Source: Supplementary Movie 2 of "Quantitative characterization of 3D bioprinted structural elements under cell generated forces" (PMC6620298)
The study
The authors mix living cells with collagen-1 solution and 3D print the mixture as thin beams inside a soft culture medium made of packed, jammed microgels swollen in growth medium. They vary the beam and the medium, and study how the beams behave mechanically.

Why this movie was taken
It is a time-lapse of one printed beam. Cells are mouse NIH-3T3 fibroblasts dyed with CellTracker Green, so green marks the cells; the collagen and microgels are not labelled. The title card gives 2 mg/mL collagen-1 and a microgel shear modulus G' of 1.92 Pa. Imaging is by confocal microscopy. After the title card there are two views of the same beam: the image as recorded (top) and a digitally stretched copy (bottom), which appears stretched vertically only, so its height and thickness are exaggerated. The clock at upper left is in hours, from 0.0 hr. The frame interval and end time are not stated; the paper's tests generally ran 24 h. The file may repeat the sequence. Scale bar 1000 µm (use along the beam's length).

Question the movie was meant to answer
Does the shape or position of the printed beam change over time after printing, and if so, how, when and where along its length?

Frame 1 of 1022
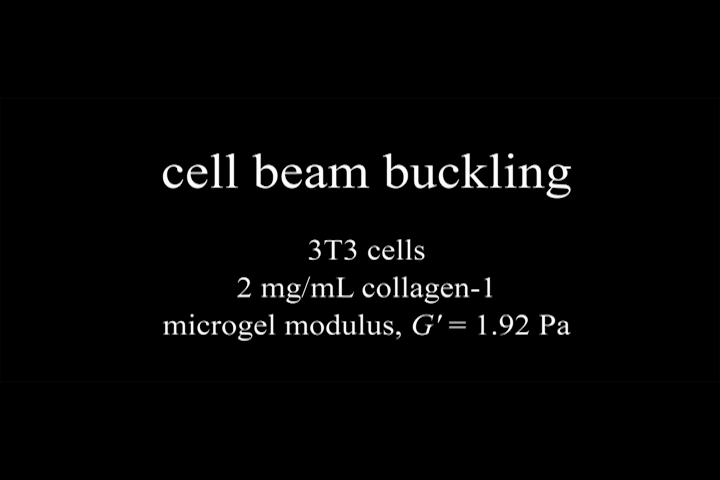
The system is a miniature artificial tissue: NIH-3T3 fibroblasts suspended in type I collagen and printed as a thin beam inside a bed of jammed microgels. In other collagen cultures, fibroblasts grip the fibrils through integrins, spread, and pull with actomyosin, drawing the network together over hours as they would when closing a wound. Here the collagen passes force from cell to cell, so many small pulls could add up to compression along the whole beam. The microgels yield during printing, then settle into a weak elastic solid that holds the beam in place, while the liquid between them feeds the cells.

The experiment asks which wins. A slender beam compressed along its axis can bend sideways, but the surrounding gel resists, and in mechanics that competition favours a wave of characteristic length over a single bow. At a modulus of 1.92 Pa the support is extremely soft, so it should resist little. Shortening, thinning or breaking are other possible outcomes.

No cells are visible yet: this frame is a title card giving 2 mg/mL collagen and naming the expected result, buckling. The beam's starting shape, and whether its cells have begun to pull, remain to be seen.

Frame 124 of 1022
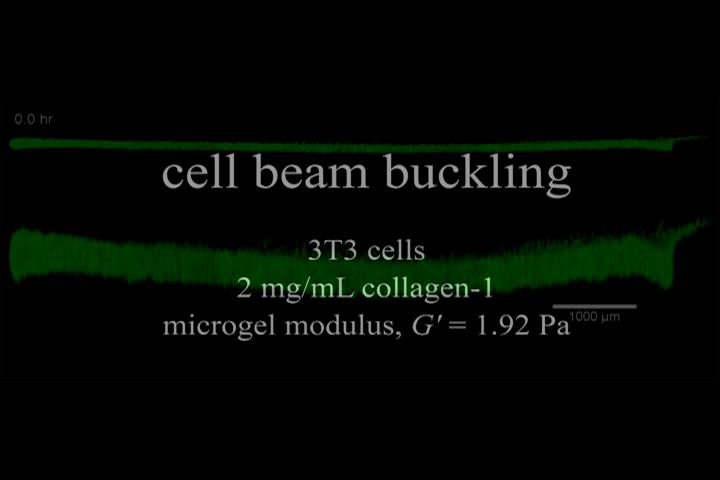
The fibroblasts now appear at the 0.0 hr baseline as one continuous, nearly straight strand about 8 mm long and very slender, roughly a tenth of a millimetre thick. Cells fill it from end to end without gaps, so contractile force could in principle pass along its whole length. The strand already dips by about 60 µm near the middle, roughly half its own thickness, an arc that vertical stretching exaggerates. With no elapsed time, this probably comes from printing or settling rather than cell pulling, and it is the shape against which later bending must be judged.

One end is blunt, while the other trails a thin tail of cells, probably drawn out as the nozzle left. Cells also fringe the upper edge toward that end, likely strays shed during printing; the stretch makes them look like spikes, so they are not evidence of protrusions. Dimness here reflects the fade-in, not weak cell labelling.

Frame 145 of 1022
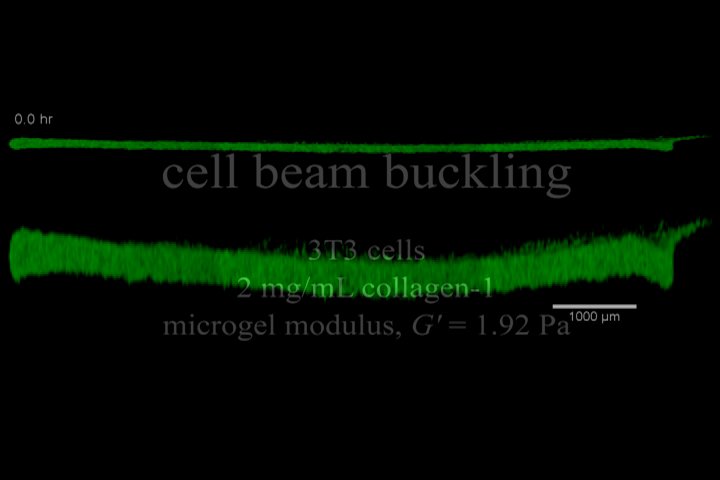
The beam has not changed: the clock still reads 0.0 hr, and its ends, shallow mid-length dip, trailing tail and fringe of stray cells all stay in place. The rising CellTracker signal is only the title card fading out, so it does not mean the fibroblasts are multiplying, packing together or taking up more dye.

At full brightness, the cells look fairly evenly spread along the beam, with no obvious cell-poor stretch that would clearly mark a weak point. Any contraction could therefore start out roughly uniform along the length, leaving the support and small printing irregularities to help decide where the beam bends. CellTracker shows where the cells are but not whether they are pulling. Freshly suspended fibroblasts are typically rounded and need time to attach and spread, so little traction is expected yet, though single-cell shape cannot be resolved here.

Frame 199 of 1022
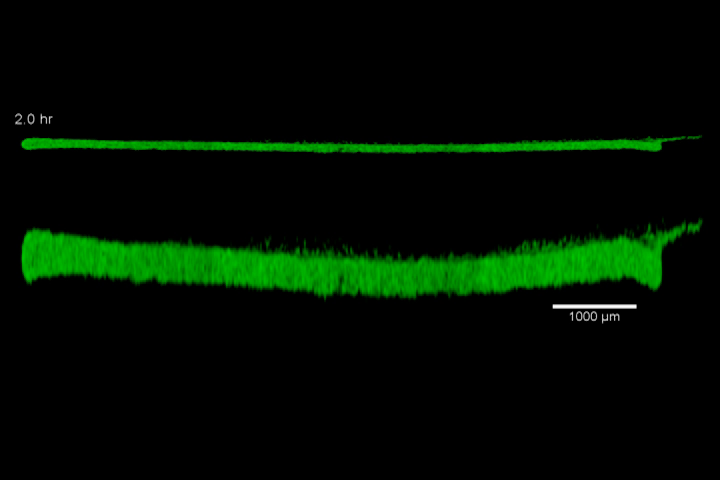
The beam shortens along its axis without bending, and most of it comes as one early step. Within the first half hour the main body loses about 0.2 mm; over the next hour and a half it loses only about 0.1 mm more, for a total near 0.3 mm, or 3 to 4% of its length. Both ends draw inward by roughly 150 µm, while landmarks near mid-length barely move and points between shift in proportion to their distance from it. The trailing cells are carried inward with their end, suggesting collagen still links them to the beam. This symmetric retraction argues against the whole sample drifting.

Fibroblast traction alone is a doubtful explanation for a step that starts at once and then stops. In other collagen cultures, fibroblasts start rounded and take about six hours to spread fully, although they can already pull fibrils while spreading (PMC2764386). Collagen setting, relaxation of printing stress or a small change in imaging scale could contribute, and a companion beam of the same cells and collagen in another microgel shows no such step.

The soft microgels evidently yield or deform enough to let the ends move. Thickness stays near 110 µm and the original shallow dip persists, so there is no buckling yet.

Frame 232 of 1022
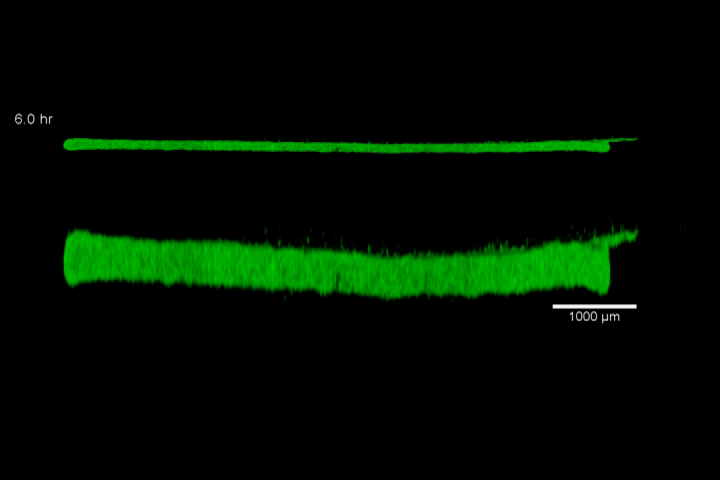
The fibroblasts now appear to be contracting the beam in earnest: it shortens by about 1.1 mm, from 7.7 to 6.6 mm (roughly 15%), and thickens by about a tenth. The pace rises to about 0.3 mm per hour from 2 to 4 hr, then eases to just over 0.2. A modest start followed by sustained retraction with sideways growth fits cells progressively gripping and pulling the fibrils better than collagen setting or stress relaxation alone, though there is still no cell-free control.

The segments on either side of a notch near mid-length shorten by nearly equal fractions, so the pull is balanced along the strand, although the tail end travels slightly farther (about 0.6 against 0.5 mm). The tail shortens too and briefly kinks before straightening. From 3.5 hr, two or so specks, probably cells that lost their collagen link, stay behind almost where they were shed. A stray beside the beam moves inward about two thirds as far as the beam next to it, so the surroundings may be dragged along partway.

The main body makes no new wave, and its initial dip flattens by about a quarter, so contraction first straightens the beam. So far the weak microgel support lets it be taken up by shortening rather than buckling.

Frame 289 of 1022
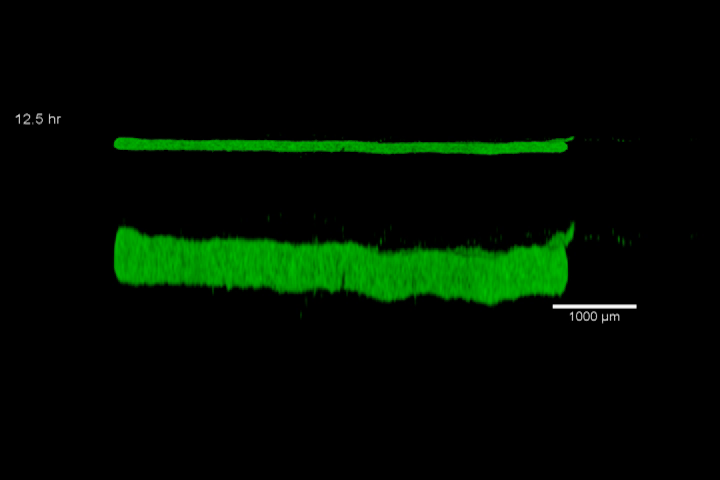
The fibroblasts keep shortening the beam, but ever more slowly: the main body goes from about 6.6 to 5.5 mm, with the rate falling from roughly 0.25 to 0.12 mm per hour. Both ends retract by 0.5 to 0.6 mm while the notch near mid-length shifts under 0.1 mm, so the pull stays nearly balanced. The slowdown probably means that the collagen resists further remodelling; in other fibroblast cultures the cells also become less able to move the matrix after the first hours (PMC2764386). Weakening traction could do the same.

Most of the tail shrinks or merges into the beam, and its stub tilts upward. From about 7 hr, stray cells are left behind beyond it, and they then creep outward, away from the retreating end, by roughly 0.1 mm. If they sit in the microgels, the medium was probably pulled inward beside the beam and is springing back once the end has passed.

The body also thickens by about a tenth, so some material is being redistributed sideways. The smooth dip becomes uneven: two low points emerge, near mid-length and closer to the tail, about 1.2 mm apart. This could be incipient buckling, but the displacement is only tens of micrometres, well below beam thickness; shortening still dominates.

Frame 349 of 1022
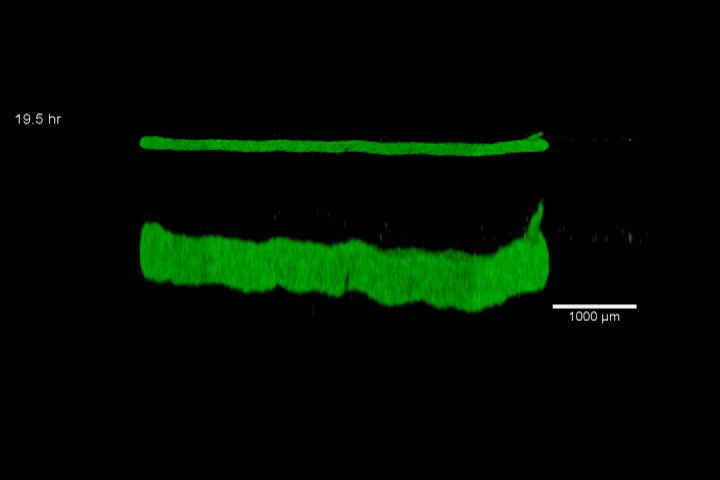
The beam is now buckling gently while it continues to shorten. The fibroblasts take the main body from about 5.5 to 4.9 mm, nearly 40% below its starting length, as the rate falls from roughly 0.1 to 0.06 mm per hour. The segments on either side of the notch each lose about 10%, so contraction remains uniform along the strand.

Low points now recur every 0.7 to 1 mm, somewhat irregularly, including new shallow ones toward the blunt end. There the upper and lower edges shift together, the mark of bending rather than uneven thickness. The bend is strongest near the tail end, where the tip rises to about 50 µm above the adjacent trough, still under half a beam thickness. This strengthens the earlier suspicion of buckling, probably growing from printing irregularities as the microgels resist axial shortening; uneven cell pull could contribute.

The tail stub shrinks onto the beam end and tilts steeply upward. The cells left beyond it keep creeping outward by another 0.1 mm or so while the beam end moves the other way. This fits slow elastic recovery of microgels that the beam had dragged inward, though nothing here labels the medium.

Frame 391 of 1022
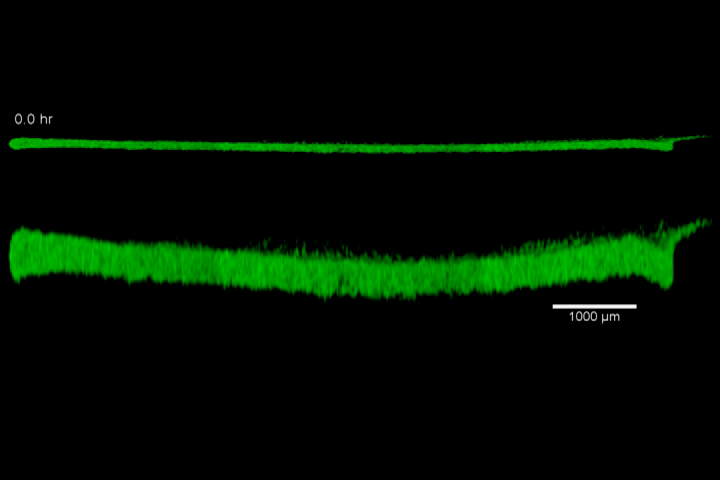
The beam has not sprung back: the clock reads 0.0 hr because the recording restarted after holding on its last time point, 19.5 hr. This says nothing about whether the fibroblasts' contraction is reversible.

The restart does allow a direct comparison. The main body goes from about 8.0 to 4.9 mm, a loss of nearly 40%, while becoming roughly a third thicker along most of its length. If it thickens equally in the unseen depth direction, its volume stays nearly constant. That points to cells reshaping the network, shortening and widening it, more than squeezing fluid out, so the slowdown need not mean that the collagen became denser. Stiffening of the reshaped network or fading traction could still explain it.

The start shows one broad, shallow dip, whereas the final beam carries undulations roughly 0.7 to 1 mm apart. The bending therefore arose after printing, although axial shortening remained by far the larger response in this very soft support.

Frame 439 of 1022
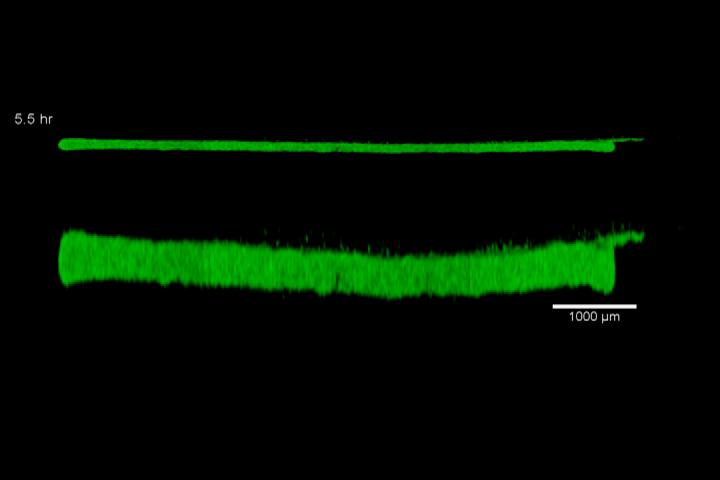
This is the same recording replayed, so the renewed contraction is not a second response, but it separates the early phases more clearly. By 5.5 hr the fibroblasts have shortened the main body from about 8.0 to 6.7 mm (16%). Roughly 0.2 mm goes in the first half hour, then very little until 2 hr, and shortening peaks near 0.37 mm per hour between 2.5 and 3.5 hr before easing. A pause followed by acceleration suggests two processes. The later one, which also thickens the beam, is probably traction building as cells spread and grip fibrils. The first step, which does not thicken it, may be stress relaxation, collagen setting or a small imaging-scale change; it is absent from a companion beam of the same cells and collagen in another microgel, so it is not an inevitable part of collagen setting.

The segments on either side of the notch shorten by similar fractions, about 15 and 17%, so contraction is already close to uniform. The body's single dip flattens by about a third, from roughly 60 to 45 µm, meaning that contraction first straightens the beam and much compression passes before any waves appear. The thin tail kinks by 3.5 hr, around when cells separate beyond its tip; it may be recoiling after losing that link, or bending more easily because it is slender.

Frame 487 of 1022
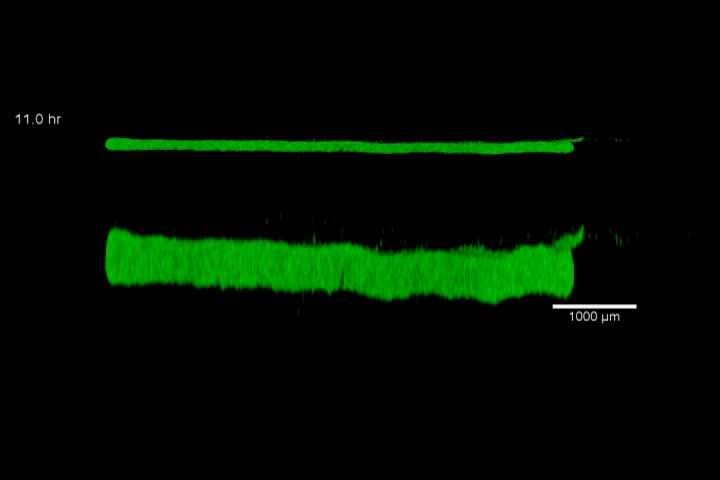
The fibroblasts carry the beam from almost pure shortening into its first waves. The main body falls from about 6.7 to 5.6 mm, holding near 0.24 mm per hour until 7.5 hr and slowing to about 0.13 by 11 hr. The replay places the change from one dip to two low points, near mid-length and toward the tail, at about 7.5 to 8.5 hr.

These low points start about 1.4 mm apart and close to about 1.25 mm as the beam shortens by a similar fraction. The wave thus seems to ride with the collagen and cells rather than being pinned in the microgels. It remains shallow, and the lower edge shows it more clearly, so uneven thickening probably contributes.

Behind the blunt end, the body thickens by roughly 10% while the flared tip barely does, evening out the flare. This fits collagen being pushed sideways as it is pulled lengthwise.

Stray cells near the tail end reveal the surroundings. Those beside the beam are carried inward, more slowly than the beam; from about 7 hr the end passes some of them, and these reverse and begin creeping outward. The beam therefore probably drags nearby microgels partway and slips past them, leaving the medium to recoil.

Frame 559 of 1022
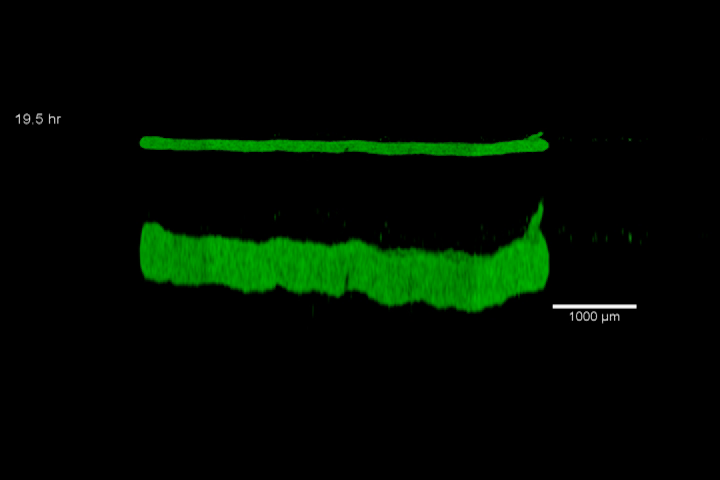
The fibroblasts go on contracting the beam while its waves grow. The main body falls from about 5.6 to 4.9 mm, the rate halving from roughly 0.12 to 0.06 mm per hour, and both sides of the notch lose 12 to 13%. Near the tail, the trough-to-tip height roughly doubles to about 55 µm, and by about 16 hr a crest emerges between the blunt end and the notch, seen on both edges.

These bends are so shallow that, in the imaged plane, they could hide well under 1% of the length, so almost all the loss is true shortening of the collagen network, unless the beam also bends in the unseen depth direction. Buckling is probably a side effect of compression against the microgels. The two older low points close from about 1.2 to 1.0 mm, supporting waves that ride with the collagen.

The tail stub's tip retracts about 0.5 mm, faster than the beam end, so the stub shrinks onto the beam as it tilts up. The stray cells beyond move the opposite way, creeping outward by about 0.1 to 0.2 mm, whereas strays beside the central beam hardly move along its length. That difference rules out simple drift of the whole sample and suggests local recovery of the microgels behind the retreating end.

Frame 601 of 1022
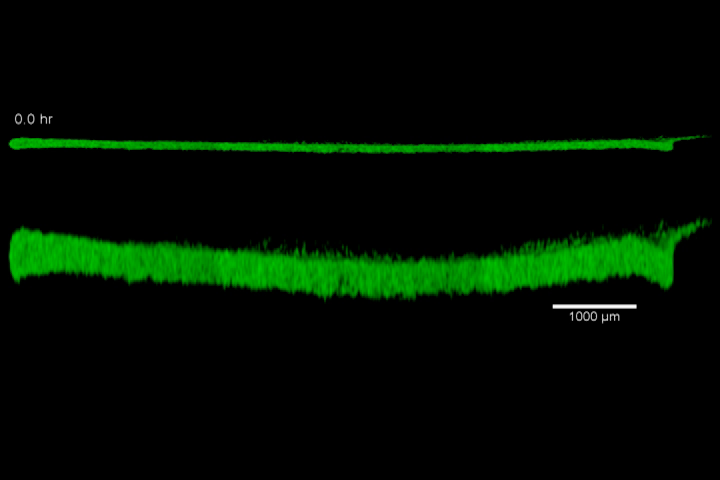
The recording has restarted, so the fibroblasts have not relaxed; the return to 0.0 hr adds no new response. Comparing 19.5 hr with the start shows how balanced the pull was: the blunt end travels about 1.55 mm and the tail end about 1.5 mm, leaving the beam's midpoint within about 50 µm of where it began.

The restart also helps identify the stranded cells. At 19.5 hr most of those beyond the shrunken tail end lie within the stretch first occupied by the main body. That position alone does not show where they began, because they were carried inward before creeping back outward. Their paths lead back to the fringe around the base of the tail, so most are probably fringe cells that were never firmly embedded in collagen; only the farthest specks were shed by the tail itself. If these strays sit in the microgels, the medium followed the beam partway and then recoiled. The interface probably combined grip and slip: enough grip to load the beam in compression, too little to stop its shortening.

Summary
Mouse 3T3 fibroblasts fill a printed collagen beam from end to end, and the network probably carries their individual pulls along its length while very soft jammed microgels support it. In other collagen cultures, fibroblasts contract the matrix through integrins, with actomyosin as a force source (PMC6413635, PMC2764386); here this is the likely cause, because CellTracker reports cell position, not force.

The main body shortens from about 8.0 mm to 4.9 mm by 19.5 hr. A step of about 0.2 mm in the first half hour is followed by very little change until 2 hr. Shortening then peaks near 0.37 mm per hour at 2.5 to 3.5 hr and slows to about 0.06 by the end. Both ends retract about equally. The body thickens by roughly a third. Its initial dip first flattens, then shallow waves appear from about 7.5 to 8.5 hr and strengthen later. The trailing tail shrinks to a tilted stub, and cells left beyond it creep outward. Resets to 0.0 hr are replays, not relaxation.

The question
Yes, the shape changes clearly; the beam as a whole hardly drifts, its midpoint straying by no more than about 70 µm and ending within 50 µm of its start. The dominant change is nearly uniform axial shortening of almost 40%, with each end moving inward about 1.5 mm (frames 199, 232, 289, 349). Gentle bending follows: the one broad dip, flattened by about a third by 5.5 hr (frame 439), gains low points near mid-length and toward the tail, then shallower waves toward the blunt end, finally about 0.7 to 1 mm apart and strongest near the tail (frames 289, 349, 487, 559). Frame 601 against 349 shows the net change. The movie answers how, when and where clearly, but why only partly: it has no cell-free control, force measurement or depth view.

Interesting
First, shortening with thickening. If the unseen depth widens equally, volume is nearly conserved, so the cells reshape the network more than they squeeze out fluid. Confidence is moderate to low; three-dimensional imaging with labelled collagen would test it.

Second, fast, pause, fast. The first half-hour step shortens the beam without thickening it and is absent from a companion beam of the same cells and collagen in another microgel. Stress relaxation, collagen setting or an imaging-scale change are all possible. The later phase fits traction building as cells spread. I am fairly sure of the timing, much less of the first cause. Cell-free beams, and beams with blebbistatin or integrin-blocking antibody, should separate the two.

Third, waves that ride with the beam while the surroundings lag and recoil. The two older low points close from about 1.4 to 1.0 mm as the beam shortens. Strays beside the beam are carried inward more slowly than it, and those passed by the tail end then creep outward by up to about 0.2 mm. This suggests that the beam partly drags, partly slips past, elastic microgels, and that early irregularities seed its bends. The stray motion is clear; reading it as microgel motion is moderately confident. Tracer beads in the microgels and collagen would show slip and recoil, and varied cell density or printed defects would test seeding.

